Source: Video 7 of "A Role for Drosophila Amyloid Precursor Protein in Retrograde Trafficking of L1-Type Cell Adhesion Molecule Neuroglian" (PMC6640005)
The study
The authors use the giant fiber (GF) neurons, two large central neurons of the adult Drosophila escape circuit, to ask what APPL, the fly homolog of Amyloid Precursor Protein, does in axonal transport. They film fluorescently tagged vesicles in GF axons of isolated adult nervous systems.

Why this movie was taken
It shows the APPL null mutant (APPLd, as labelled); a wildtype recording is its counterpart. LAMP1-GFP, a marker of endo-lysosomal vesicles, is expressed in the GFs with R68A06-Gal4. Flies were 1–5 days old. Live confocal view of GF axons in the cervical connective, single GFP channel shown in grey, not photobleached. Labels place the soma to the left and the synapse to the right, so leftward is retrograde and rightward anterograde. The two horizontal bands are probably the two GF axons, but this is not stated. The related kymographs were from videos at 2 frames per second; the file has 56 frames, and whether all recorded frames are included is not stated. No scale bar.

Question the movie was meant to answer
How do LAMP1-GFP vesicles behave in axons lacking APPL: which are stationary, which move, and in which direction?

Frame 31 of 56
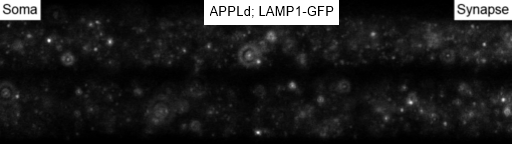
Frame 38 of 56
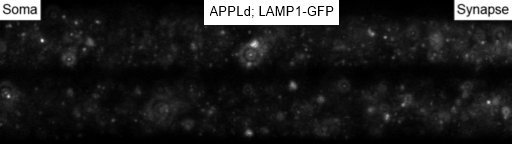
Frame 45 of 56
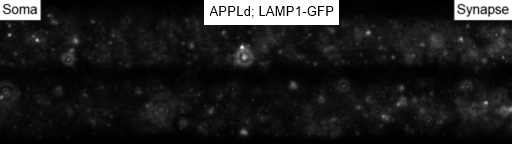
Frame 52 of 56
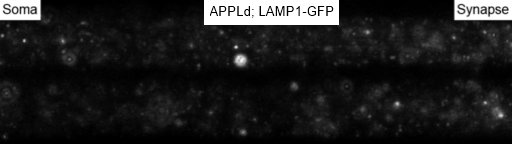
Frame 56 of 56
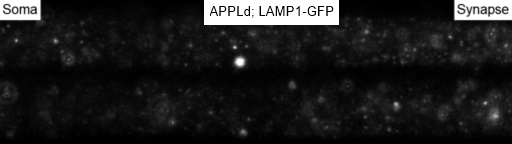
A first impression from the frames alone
A paused compartment and a small waiting punctum start somaward together, coalesce and brighten, and a dim companion is later left behind. Seen: from about frame 21 to 30 a small LAMP1 punctum sits nearly still on the soma side of the larger compartment, which itself pauses around frames 26-30. From frames 31-32 both move somaward, and their spacing stays within about one body width through frame 35. At frames 37-38 they form one elongated bright object, and by 41-43 one compact bright spot. From frame 45 a dim companion sits just behind and stays almost fixed while the bright spot moves on. The notes describe the compartment's run but not this partner. A shared start after a shared pause suggests tethering, co-transport or one motor ensemble acting on both. The merger could be contact, transient fusion or overlap. Confound: the compartment changes from ring-like to sharp at the same time, so refocusing alone could explain the brightening. The late companion may be a different vesicle.

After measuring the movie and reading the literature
Two vesicles set off together, then overlap
In one fly giant axon, a larger vesicle pauses behind a small, almost still one and the two set off toward the cell body at nearly the same time and then overlap, but such joint starts are no commoner than chance in this movie or in the normal-fly counterpart, and much of the brightening is the larger vesicle coming into focus.

Retrograde vesicles in the giant axon stop and start constantly. The question is whether this one pair shows anything beyond that. The decisive tests of fusion or tethering cannot be run here: one colour, one plane, near-clipped signal.

The described events are real. The larger compartment runs toward the soma, then stands at x 273-274 in frames 26-30. About 11-12 pixels ahead, a small punctum has been almost still since about frame 13, creeping 2-3 pixels. Both leave between frames 30 and 32; an automatic criterion puts the starts two frames apart. The punctum's old position is mostly empty once the compartment has passed. From frames 32 to 36 the centres are 7-9 pixels apart; at 37-38 they can no longer be separated. One bright spot travels on, and from frames 44-45 a dim, fixed punctum is left at x about 247. A still punctum 12-20 pixels away does not shift, and another neighbour glides past without pausing, so drift does not explain the start.

The joint start is not evidence of coupling. A detector that finds this pair gives 4 neighbouring co-starts within two frames among 64 starts; shuffled times give 4.70 (P = 0.71). Within one frame it is 2 against 3.00. The wildtype LAMP1 movie has 2 among 59 starts, against 1.86 or 1.16 expected. Nor did the pair move as a unit: spacing shrank from 11.7 to 7.6 pixels, and steps within the run correlated only 0.21, on six steps; including the shared pause it is 0.59. What remains suggestive is the five frames of close travel, which this null does not test.

The brightening is largely optical. The compartment changes from ring to compact spot in the same frames that the peak rises from 135 to 244. Integrated signal cannot settle fusion: it rises from about 7-8k to 10-11k on the halo of the large ringed body and later falls to about 3k, a loss I cannot explain with bleaching and focus uncorrected. The companion's signal is in the small punctum's range, so the compartment may have overtaken the punctum and dropped it; a previously hidden stationary vesicle is also possible.

The paper counts stationary and moving LAMP1 vesicles and finds no effect of APPL loss; the text passages read and Figs 1 and 3 mark no such pair. Linked cargos that stop, travel together and sometimes separate are known in COS-7 cells (PMC10645962). Best reading: chance-level simultaneous departure, catching up and overlap with refocusing (about 70%); a loose tether about 17%, fusion about 8%.

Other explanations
1) Loose tether or hitchhiking (about 17%). For: joint start and five frames at 7-9 px. Against: co-starts at chance in 2 of 2 LAMP1 movies, spacing not fixed, run-step correlation 0.21 on six steps, apparent gap between the images before the start.
2) Contact, transient fusion or merger (about 8%). For: one compact bright spot f38-44. Against: P refocuses in those frames and a companion with S-like flux appears afterwards. The deciding test, content or membrane mixing in two colours, cannot be run on this single-plane, near-clipped, one-channel movie.
3) Local axoplasm movement carrying both (under 5%). The large ringed body also drifts somaward, about 250.8 to 242.7 over f38-46, while P goes from 254 to 239. Against: the static punctum 12-20 px away does not move and neighbour Q keeps its own pace.
4) Tracking error, S stayed and a fragment of P moved ahead. Against: S's old site is mostly empty after P passes and S is already displaced at f31 while P is about 11 px away. Unlikely.
5) The companion is an older stationary vesicle uncovered when P passed. The ringed body's rim gives values of 16-49 at that site in f26-38, so this stays open.

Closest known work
PMC10645962 (opened, passages) is nearest: label-free tracking in COS-7 cells shows cargos moving as pairs or trimers, stopping together at obstacles and occasionally splitting; for one dimer the two-dimensional distance varies by no more than about 350 nm. Same: two cargos pausing, travelling together, one left behind. Differs: non-neuronal cells, lasting linked pairs, fast imaging. Left as new here: only one example in an adult fly axon with LAMP1, without evidence of a link.
PMC6890474 (abstract only): RNA granules hitchhike on lysosomes through annexin A11; different cargo, molecular tether shown.
PMC8186482 (abstract only): tethered LAMP carrier vesicles around multivesicular bodies in HeLa; no axonal co-start.
PMC4674899 (opened, passages): endosomes held by an elastic tether in axons; no vesicle pair.
PMC5570280 (opened, keyword passages): giant fiber Nrg transport; the passages found do not describe such pairs.

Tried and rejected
First co-start detector found 0 in three movies but missed the known pair because the ring-shaped P is split; replaced by a two-scale detector that recovers P and S, at the two-frame tolerance only. Integrated-signal test for fusion: halo of the ringed body, near-clipping, and a static punctum that still halves after global bleach correction (50 to 25, f26-44), so neither gain nor loss is claimed. Two-component fits after f46 sometimes lock onto the ringed body and were not used; late flux centres are from fits or peaks at the spot. Near-pair velocity correlation was median 0.06 versus 0.01 for far pairs: no general coupling. Radial-symmetry tracking of the ringed body was noisy. Repeated or spliced frames: frame differences are smooth.

